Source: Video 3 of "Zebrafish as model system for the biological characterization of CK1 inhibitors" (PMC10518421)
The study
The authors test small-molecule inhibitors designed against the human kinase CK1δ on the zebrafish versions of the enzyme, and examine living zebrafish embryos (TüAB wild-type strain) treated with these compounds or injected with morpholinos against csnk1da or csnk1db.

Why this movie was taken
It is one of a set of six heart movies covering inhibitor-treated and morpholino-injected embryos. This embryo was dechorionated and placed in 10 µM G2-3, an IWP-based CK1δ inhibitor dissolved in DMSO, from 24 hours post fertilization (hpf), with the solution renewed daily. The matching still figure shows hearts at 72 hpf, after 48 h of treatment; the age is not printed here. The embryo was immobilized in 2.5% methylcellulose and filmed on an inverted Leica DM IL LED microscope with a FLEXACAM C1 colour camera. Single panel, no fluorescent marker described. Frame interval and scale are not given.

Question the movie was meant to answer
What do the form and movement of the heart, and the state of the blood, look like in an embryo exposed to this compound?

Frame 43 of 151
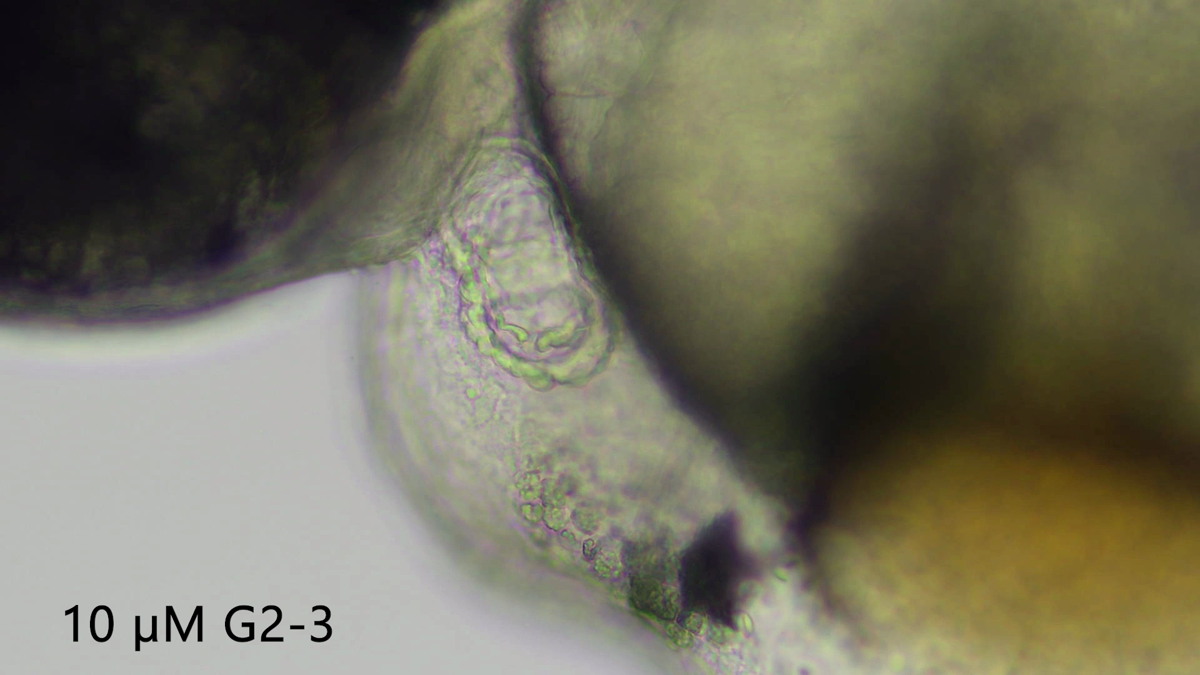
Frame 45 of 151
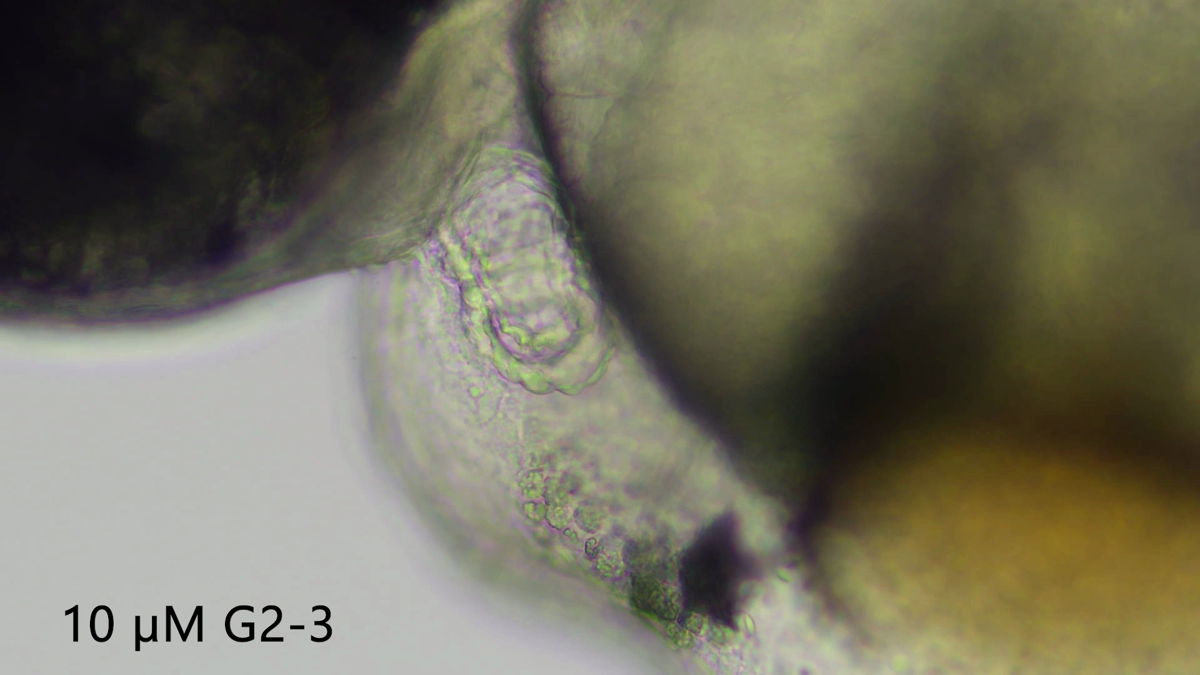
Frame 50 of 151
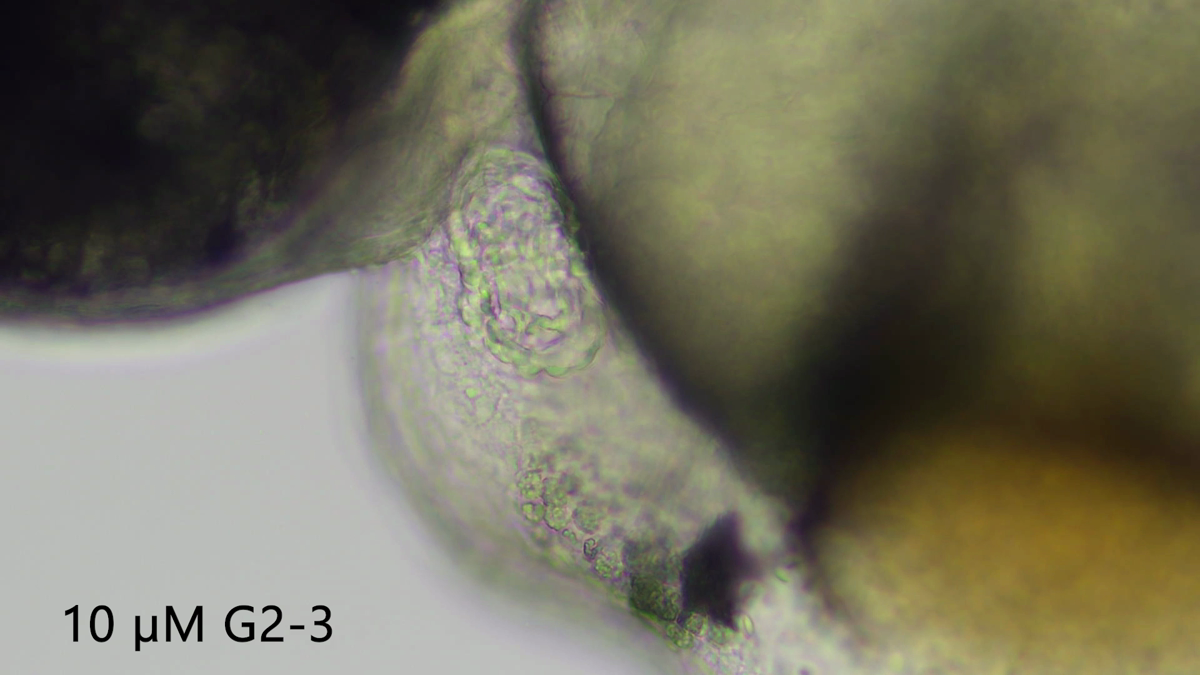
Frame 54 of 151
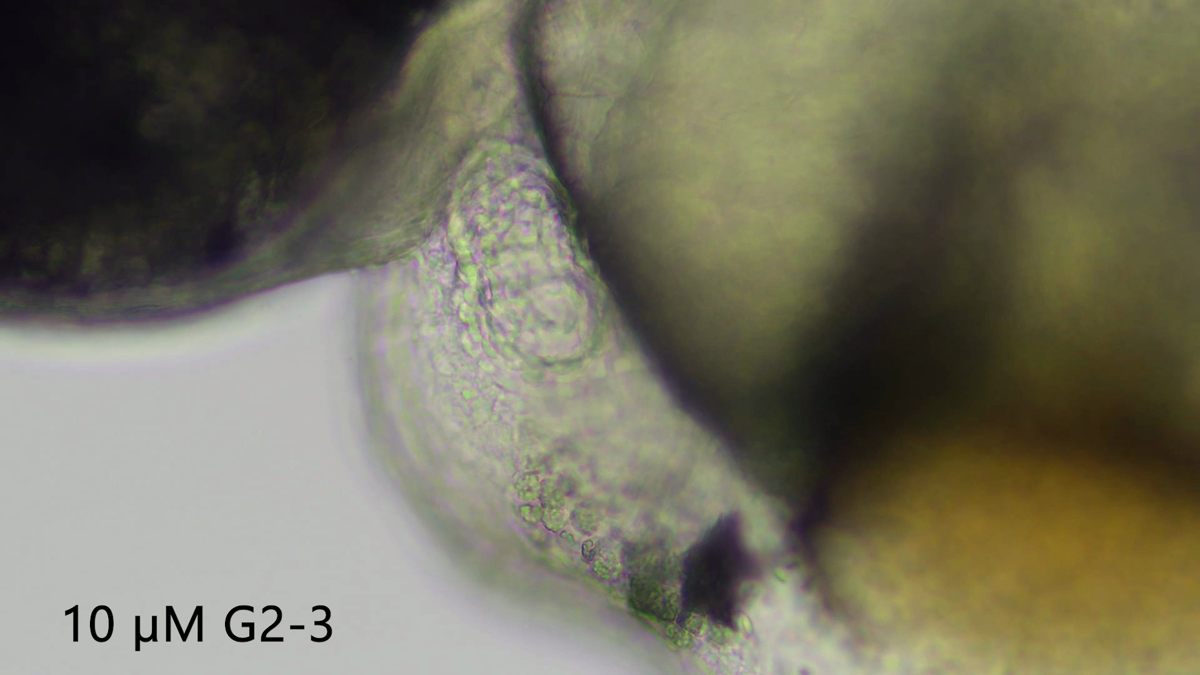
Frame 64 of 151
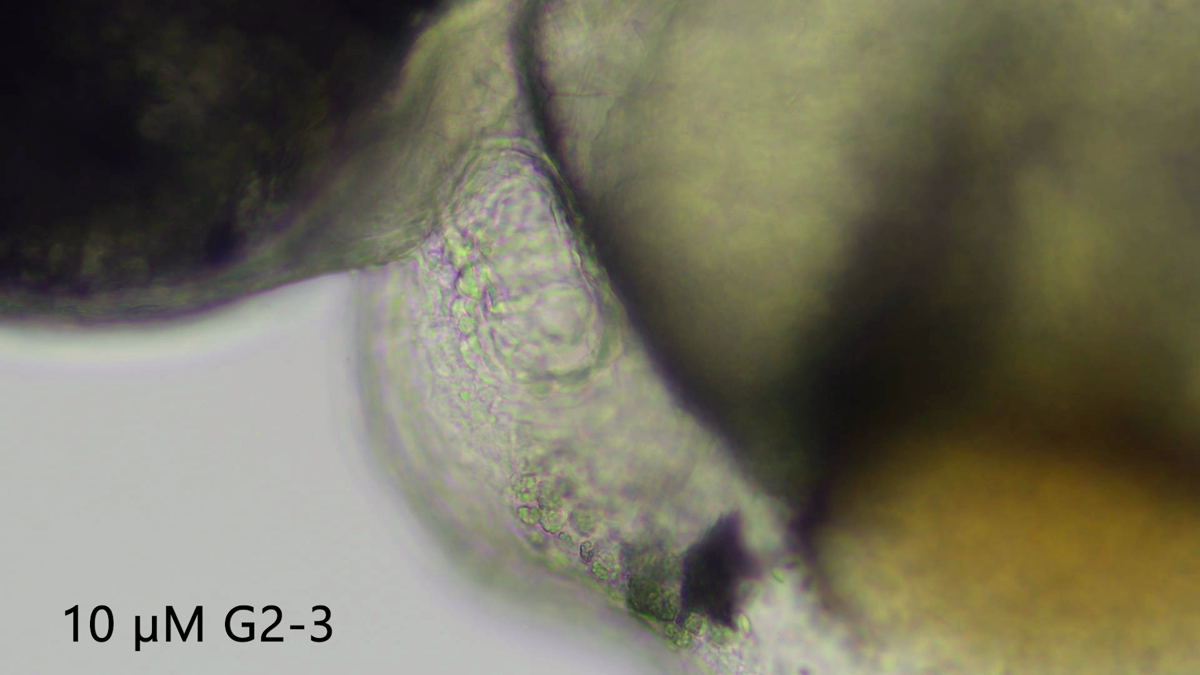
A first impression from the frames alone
Contraction itself seems prolonged, not only the pause between beats. In the frames, the lower chamber tightens near 42, 87 and 135 and reopens near 54, 99-100 and 147, so it stays contracted for about 12 frames. The upper part follows about six frames after the lower chamber and releases a few frames after the lower ring opens. Active shortening therefore takes about 14-16 frames of a roughly 46-frame cycle. The notes give 10-11 frames for a whole cycle in the control movies. If the camera rate was the same, one squeeze here lasts as long as a complete control beat, and the delay between chambers is about half of one. A slow pacemaker alone would mainly lengthen diastole. Slow conduction together with slow contraction and release suggests a wider change, such as altered calcium handling, action potential duration, energy supply or temperature. This is inference, because the frame rate is not stated and contraction normally lengthens somewhat at low rates.

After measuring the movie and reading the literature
Drug-treated heart mostly pauses longer, squeezes slightly longer
In one zebrafish embryo given the kinase inhibitor G2-3, filmed for three full beats, the heart beats about four times more slowly than in control movies; most of the extra time is rest, the ventricle's squeeze is only modestly longer, and the upstream chamber reopens late.

What cannot be tested comes first: frame rate and temperature were not found, there is one embryo per condition, no normal heart slowed to the same rate, and no calcium or voltage signal. Every claim below is about this embryo.

The G2-3 heart contracts as a two-step wave in 3 of 3 complete beats. The lower chamber, presumed atrium because it leads, shortens at frames 41.5-44.5; the upper, presumed ventricle, at about 44.5-52; both relax and the heart is nearly still until frame 86. The first reader's order and 46-frame cycle are right.

The comparison drawn from them is not. Fourteen to sixteen frames sums two staggered chambers and their release, whereas a 10-11 frame control cycle contains overlapping beats. By one flow method, ventricular shortening takes 7.7 frames with G2-3, 6.8 in DMSO and 5.9 in the control morphant. Moving the measuring box by 20 pixels gives 7.3-9.5, 6.2-6.7 and 5.6-5.8. The lengthening is therefore real within these movies but modest, 1.1-1.7 fold, in a cycle more than four times longer. Most extra time is rest, absent from 4 of 4 DMSO and morpholino movies and present in the other inhibitor movie. Against this reading, tracked ventricular area takes about 8-9 frames to fall, against 5-6 in the controls, so contraction may be lengthened somewhat more.

Late atrial reopening is the other difference: 7.0-10.3 frames, against 4.0-5.5 with G2-2 and 3.0-5.3 in the two csnk1d morphants. Since G2-2 beats more slowly still, rate alone does not set it. Single beats overlap at some box positions, and the ventricle may be stretching the atrium open. A longer delay between chambers failed the same test in one of five positions and is not claimed for G2-3.

A frame-rate difference cannot give all the unequal stretches, but a modest one could erase the ventricular effect. Cooling slows rate and wall velocity about equally, unlike here. Poor filling and general toxicity are likely contributors, by inference. The proposed calcium, action-potential or energy causes are untested.

The paper reports bradycardia, hearts that do not pump, and in Table S6 cardiac arrest; its Figures 6, 8 and 11 show stills. I found no beat-phase timing. The nearest opened paper shows caffeine bradycardia with prolonged relaxation in zebrafish larvae. In 2 of 2 csnk1d morphant movies the beat is at control rate, so knockdown did not reproduce the slow rate; why is untested.

Verdict: mainly bradycardia, with a modest, partly method-dependent change in contraction and relaxation.

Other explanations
1. Primary prolonged contraction (action potential/calcium/energy), the first reader's idea. About 17%. For: late atrial reopening; area tracking 8-9 against 5-6 frames. Against: ventricular divergence only 1.1-1.5x DMSO. Mechanism unmeasured.
2. Different frame rate or export. About 10%. Against: all files 151 frames; control and morphant periods agree; intervals stretch unequally (ventricle 1.1-1.7x, cycle 4.3x), so no one scaling gives all. For: no rate in the Methods passages read; a modest rate difference could erase the ventricular effect. At an assumed 30 fps, controls are about 165-175 beats/min and G2-3 about 39.
3. Low temperature. About 5%. Cooling 28 to 22 °C lowers heart rate (276 to 136/min) and systolic wall velocity (316 to 173 µm/s) about equally in 3-day embryos (PMC2291041), unlike this unequal stretch. Not recorded.
4. Geometry. Remainder, overlaps others: lower-chamber reopening peaks while the upper chamber pulls on it, and shifting the ROI changes it from 7.0 to 10.3. Chamber names rest on order of contraction.
5. On-target CK1δ loss as cause of the slow beat: not tested. 2 of 2 csnk1d morphant movies beat at control rate, which counts against a simple form of it; dose, residual protein or compensation could explain that.

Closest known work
Nearest opened: PMC8771564 (passages). 3 mM caffeine in 3-5 dpf zebrafish larvae gives marked bradycardia, a longer cycle and a prolonged joint relaxation phase, with ventricular filling waiting for atrial contraction. Same: long rest between beats under a drug. Different: another drug, calcium biosensor; after 1 h the ventricular calcium rise shortly followed the atrial one. Left as new: beat-phase description for a CK1δ inhibitor, with late atrial reopening, in one embryo.
PMC10518421 (source, opened): bradycardia reported, phases not found.
PMC2291041 (opened): ventricular wall velocities, effect of MS-222 and temperature; at 2 days MS-222 cut velocities about 30% before rate fell, so speed and rate can separate. No CK1 drug.
Abstract only: PMC10969970 (POPDC1, AV dysfunction); PMC10813327 (CK1 sites on connexin-43; lead only).
Searches returned no other paper on CK1δ inhibitors and beat phases in zebrafish.

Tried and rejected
Lagrangian lower-chamber area drifted to 1.3-1.6 after one beat and was discarded; G2-2 and da ventricle tracks also failed to close. Divergence was used instead, then tested at five ROI positions: ventricular duration and atrial reopening kept their order of means against DMSO/StdMO and against G2-2/da/db respectively; chamber delay did not (G2-3 3.9 at +20 px down, one beat 0.7, against db up to 5.1), so my earlier claim of a clear longer delay is withdrawn for G2-3. G2-2 ventricular duration falls to 5.4 at one position, within control range. Normalising to da/db morphants as neutral controls is not justified. da atrial shortening (1.7 frames) is probably an ROI underestimate. Kymographs showed phases but not sharp enough edges. Repeated frames: only frames 1-2 in four files.

